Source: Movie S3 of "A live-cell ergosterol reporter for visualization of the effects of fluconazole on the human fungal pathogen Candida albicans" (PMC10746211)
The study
The authors adapted a genetically encoded sterol sensor, D4H (domain 4 of a bacterial toxin) fused to a red fluorescent protein, to follow ergosterol in living Candida albicans during budding and filamentous growth, and to test the effects of blocking its synthesis.

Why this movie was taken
It compares budding cells without and with fluconazole, an azole drug that inhibits Erg11, an enzyme of ergosterol synthesis. Cells are otherwise wild type and express RFP-D4H. The sensor is made in the cytoplasm, so it can bind only free ergosterol accessible from there, such as in the inner leaflet of the plasma membrane. Top panel: Control; bottom panel: Fluconazole (per the methods, 10 µg/mL; control 0.02% DMSO). Washed overnight-grown cells were put on agarose pads and imaged by spinning-disk confocal microscopy. The display appears inverted: darker means more signal. The printed clock runs from 00:00 to 06:00, most likely hours:minutes, over 25 frames (about 15 min apart). Scale and projection are not stated for this movie.

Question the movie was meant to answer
Where is the ergosterol reporter over time in budding cells with and without fluconazole, and how do the cells grow in each condition?

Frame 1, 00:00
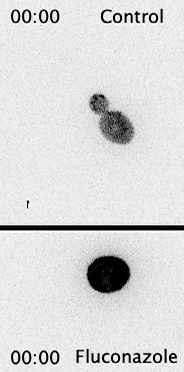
Candida albicans yeast cells grow by budding: secretory vesicles carry membrane and wall material to the bud, and the growing surface must be supplied with ergosterol, the sterol that sets membrane order in fungi. Erg11 catalyses a step in its synthesis. Fluconazole blocks that step, so a treated cell should have to divide its existing ergosterol among its descendants while, as known from other work, abnormal methylated sterols build up. RFP-D4H, made in the cytoplasm, binds free ergosterol on membrane faces it can reach; without accessible sterol it should stay soluble. The movie therefore asks both where the sensor sits and whether growth continues.

At the start, the control is a mother with a smaller bud attached at a narrow neck. Sensor fills both bodies in a grainy pattern, with a few denser spots near the bud's edge but no continuous plasma-membrane rim, so much of it is probably unbound as these overnight-grown cells leave stationary phase. The fluconazole cell is a single, unbudded oval whose signal is so saturated that membrane and cytoplasm cannot be separated. Its stronger signal more likely reflects cell-to-cell differences in sensor level than extra ergosterol, since drug action on sterol pools should take time.

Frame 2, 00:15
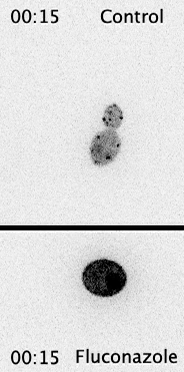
In the control, the sensor is moving from a mostly diffuse state into discrete sites, which suggests that patches of ergosterol are becoming accessible on cytoplasm-facing membrane. The haze in mother and bud has thinned, while compact puncta stand out, mostly along the cell edges, with some appearing to lie inside the bud. They could be sterol-rich plasma-membrane patches, endocytic sites or endosomes just beneath it; without a second marker these cannot be told apart. Recruitment would draw down the soluble pool, although bleaching or a focus change could also contribute to the fainter haze. The bud looks slightly longer, consistent with growth, but the pair has turned, so this is not certain.

The fluconazole cell remains unbudded and about the same size. Its sensor has become uneven, with a dense, rounded zone on one side, possibly the nucleus or cytoplasm displaced by a large vacuole. It shows no resolvable puncta, but its near-saturated signal could hide them, so this is not yet evidence of sterol loss.

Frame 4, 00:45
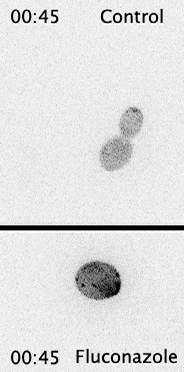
The control cell is putting its growth into the bud, which has become longer and broader while the mother has changed little. Most puncta disappeared within 15 minutes, leaving faint, diffuse sensor and a small cluster at the bud tip, seen in both later frames. That corrects my earlier reading of steady recruitment into patches: most were transient, or moved out of focus. The tip cluster probably marks accessible ergosterol where secretory vesicles deliver new membrane, though sterol-bearing endocytic sites also concentrate there.

The fluconazole cell has not budded or clearly enlarged, yet its sensor is fading too. Dilution by growth therefore cannot be the main cause here; bleaching or sensor turnover is more likely. With less saturation, small puncta show near its edge, and the dense zone now lies against the cell margin, which makes a nucleus less likely. It could be a sterol-rich cortical domain or an early polarity site, but no bud confirms that. Some accessible sterol probably remains, as expected this early in Erg11 inhibition.

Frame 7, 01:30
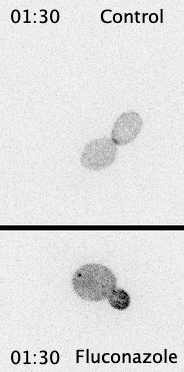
The control cell is switching from bud growth to division, and accessible ergosterol moves with that switch. The tip cluster was lost as the bud neared its mother's size; by 01:15 sensor had gathered at the neck and it is weaker there now. This fits secretion and membrane turnover redirected to the neck for cytokinesis and septum building, although separation itself cannot be seen.

The fluconazole cell has budded from the sensor-dense margin, so that zone was very probably the polarity site I only suspected earlier. A tiny bud appeared by 01:00 and has since swelled to about half the mother's diameter. Sensor first filled the bud, then marked its outer edge, and is now spread in patches through it, perhaps as growth becomes less tip-directed. The mother faded and kept one clear punctum, so the bud holds most of the concentrated signal. Erg11 inhibition has not yet prevented polarisation or budding, probably because existing ergosterol is being used.

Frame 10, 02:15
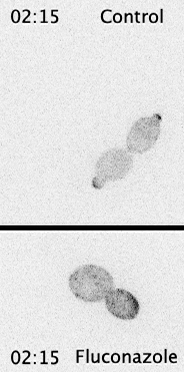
The control pair has finished its first budding cycle, and both cells have begun a second. Sensor left the neck by 01:45, leaving no polarised site. By 02:00 each cell had a dense cap or spot at the pole farthest from the old neck, and each now carries a small sensor-rich bud there, the mother's being larger. Accessible ergosterol therefore marks the site before a bud is visible, probably because Cdc42-directed secretion and endocytic recycling concentrate there. Near-synchronous budding implies that the two now run separate cell cycles, even though they remain together.

The fluconazole cell is still on its first bud, now about three-quarters of the mother's diameter. Sensor thins inside the bud but stays enriched along its outer margin, so my suggestion that growth was becoming less tip-directed looks premature. The mother's bright punctum has faded into weak specks. Because this bud emerged only around 01:00, the lag behind the control cannot yet be blamed on the drug.

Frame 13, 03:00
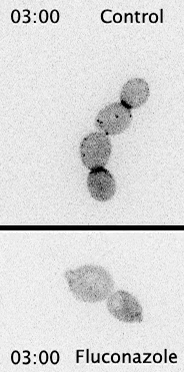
The control cells reach division of their second cycle, and accessible ergosterol has moved from bud tips to necks again. Sensor marked the growing bud edges at 02:30, looked faint at 02:45, and by 03:00 forms a dense band at both new necks while the buds approach mother size. This repeat supports a cell-cycle-linked shift, probably as secretion and endocytic recycling turn to cytokinesis. Cortical puncta reappear mainly in the mothers. Because diffuse signal also rises in all four cells within 15 minutes, focus or illumination may exaggerate the increase, but not the neck enrichment.

The fluconazole pair follows the same sequence later. Sensor gathered at the neck at 02:30, then left it; a cap formed at the mother's far pole by 02:45, and both cells now carry small outgrowths, probably buds, at their outer poles. Sensor is only modestly enriched there. Bud emergence to neck recruitment took about 90 minutes. The control's second cycle seems to need only 45, but the same change in focus or illumination may enlarge its buds in this last step. The control's first bud, already present at 00:00, needed at least 75 minutes, so the drug has not clearly slowed the cycle.

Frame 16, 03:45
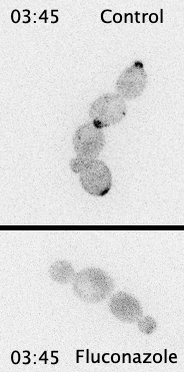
The control cells leave division and rebuild polarity for a third cycle. Accessible ergosterol cleared from both newest necks by 03:15, then gathered at new sites. The daughters carry dense caps opposite their birth necks, one already tapering into a bud. One mother has a sensor-rich site near the old neck between the two mothers; the other seems to have budded beside its newest neck. That bud began dense at 03:30 but is now larger and faint, so enrichment can be brief or leave focus.

Fluconazole-treated cells are still growing, and the outgrowths are now clearly buds. The mother's bud never became more than weakly sensor-rich; the daughter's concentrated sensor at 03:15 and 03:30 and now keeps only a faint spot at its tip. Their diffuse signal is about as strong as in control cells that carried dense caps at 02:00, so accessible ergosterol is probably becoming limiting, rather than sensor, although focus could contribute. Both buds are about 60% of their mothers' diameter 45 minutes after appearing. The control's second-cycle buds reached a slightly larger share in about 30 minutes, which, with frames 15 minutes apart, shows a modest lag at most.

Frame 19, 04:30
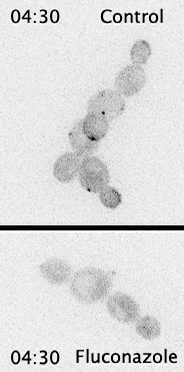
The control cells are building a third set of buds, and accessible ergosterol spreads out as those buds grow. The three polarised sites have all produced buds. Sensor formed dense crescents over their tips at 04:00, then thinned along the outer margins, leaving a compact tip spot on one and patches on another. This suggests that polarised delivery and recycling relax as the buds swell to roughly two-thirds of mother diameter. The fourth, older bud nears mother size with only diffuse sensor. Two cortical puncta stay in place for at least 15–30 minutes, so some sterol-rich sites outlast the transient ones seen earlier.

Fluconazole-treated buds reach about 70–80% of mother diameter some 90 minutes after emergence. The mother's bud has nearly stopped swelling while the daughter's still enlarges. The mother's bud first widened by about half in 30 minutes, close to the control's outermost third-cycle bud from a similar starting size, so its early growth was not clearly slowed. Sensor is diffuse, without tip caps or neck bands, which supports depletion of accessible ergosterol, although weaker sensor signal could hide small sites. A faint, slightly sensor-rich speck beside the larger mother might be a new bud; one frame cannot settle it.

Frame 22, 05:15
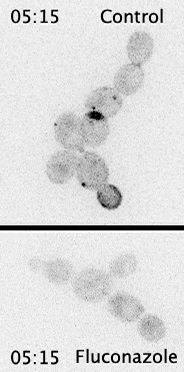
The control buds are finishing growth at different times, and accessible ergosterol follows each bud's stage. The bud between the two mothers rebuilt a dense tip crescent at 04:45, so I was premature in saying its polarity was relaxing; by 05:00 the tip had cleared, and a strong band now fills its neck, probably as membrane traffic turns to cytokinesis. That took about 90 minutes from emergence, as in the first fluconazole bud. The smallest bud instead carries sensor around nearly its whole edge, consistent with broader surface growth. A cortical punctum on its mother has lasted 75 minutes, suggesting a stable sterol-rich site.

The fluconazole-treated family adds two buds. The speck was indeed a bud, swelling evenly filled to about two-thirds of its mother's diameter in 45 minutes; another, visible since 04:45, grows from the outermost cell. Neither shows a sensor cap, so budding seems able to proceed without detectable lasting enrichment. Diffuse signal in their two parent cells is now only about 60% of that in control cells, so a shortage of sensor could hide weak sites there. The other treated pair stays nearly as bright as some control cells and also lacks caps, but has made no new bud.

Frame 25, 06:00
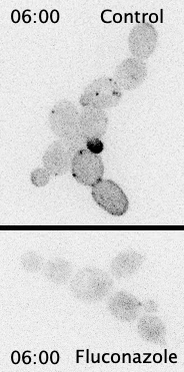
Control cells start another round of budding, and accessible ergosterol relocates quickly as they do. The strong neck band cleared by 05:30. The daughter it had served then formed a spot at its opposite pole, which became a sensor-dense bud by 06:00. A neighbouring cell also marked its site before budding, but its bud is already diffuse. One original cell, beside the old neck, bulges under a patch of sensor and may be budding too. The smallest 05:15 bud rebuilt a tip crescent, so its rim did not mean lasting broad growth. It elongated, lost the crescent, and now shows spots at its neck, probably the start of cytokinesis traffic. Its mother's cortical punctum has lasted two hours.

Fluconazole-treated cells still bud: the outermost bud is about three-quarters of its mother's diameter, another appeared at 05:45, with only a faint speck at its neck, and a tapering tip may be one more. Caps and bands remain absent, supporting reduced accessible ergosterol, though diffuse signal in the larger treated mother is now about half that of most control cells. Bodies rose from one to at least seven, against two to ten in control, so budding is not blocked; the clearer difference is sensor localisation.

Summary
*Candida* buds by sending secretory vesicles to a polarised site, then to the neck for division. RFP-D4H reports where ergosterol on cytoplasm-facing membrane becomes accessible along this route. Control sensor began mostly diffuse, with transient puncta at 00:15 and a bud-tip cluster by 00:45. It gathered at the neck at 01:15, at new bud sites before emergence at 02:00, and as dense neck bands at 03:00. Later cycles mostly repeated this, no longer in synchrony, ending with a sensor-dense new bud at 06:00.

The fluconazole cell first behaved similarly. Its sensor-dense margin at 00:45 gave rise to a bud by 01:00, and sensor reached the neck at 02:30 and a new pole by 02:45. Enrichment was modest at 03:00 and brief in one bud (03:15 to 03:30); by 04:00 sensor was diffuse, yet buds kept forming to 06:00. Probably the inherited ergosterol supported early polarity, then became too scarce or inaccessible to recruit the sensor. In fission yeast another azole also sends D4H to the cytosol (PMC7265315).

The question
Control sensor cycles between bud sites, growing tips and necks, with puncta besides (03:00, 04:30, 06:00). Fluconazole-treated cells show polarised sensor early (00:45), weak or brief enrichment from 03:00, and almost entirely diffuse sensor after 03:45, apart from faint specks at 04:30 and 06:00. Both grow by budding: control from two bodies to at least ten, treated from one to at least seven. First bud emergence to neck recruitment took about 90 minutes with drug (01:00 to 02:30), as did one control third-cycle bud (03:45 to 05:15). From 03:15 to 06:00 projected cell area rose about 1.7-fold with drug and 2.2-fold in control, so growth is not blocked and at most modestly slowed.

It answers the localisation question fairly clearly but the growth question only partly. There is one lineage per condition, and the starting stages and sensor levels differ. Caps were lost while diffuse signal still matched control cells that had caps at 02:00, but by 06:00 some treated cells are only about half as bright as control, so weak late sites could be hidden. Diffuse sensor indicates less accessible ergosterol, not necessarily none.

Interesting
1. Treated cells bud without detectable sensor caps after 03:45. Polarity may need little accessible ergosterol, or methylated sterols may substitute; in *C. albicans* these help cells survive fluconazole (PMC9973333). I am moderately sure of the uncoupling; small caps may be missed. Imaging a Cdc42-GTP reporter with RFP-D4H, alongside sterol measurements, would test it.

2. Control neck bands appear and clear within about 15–30 minutes (03:00 to 03:15; 05:15 to 05:30), and sensor then marks new bud sites. Fission yeast differs: D4H covers the cortex and clears from the division site (PMC7265315). Accessible ergosterol may be redistributed by secretion, endocytosis, transfer proteins at membrane contact sites or lipid flippases; loss of the flippase Drs2 sends D4H to internal structures in *C. albicans* filaments (PMC9797089). The timing is well supported, the mechanism is not. Faster imaging with septin and Sec4 markers, plus endocytosis, Osh or flippase mutants, could separate these.

3. One control punctum lasts two hours (04:00 to 06:00) and another about 105 minutes, while early puncta vanish within 15–30. Lasting sites could be eisosomes, membrane contact sites or internal sterol-rich compartments, and brief ones endocytic patches. Persistence is fairly sure, identity a guess. Co-imaging Lsp1, an endoplasmic reticulum marker, an endosome marker and Abp1 would test this.

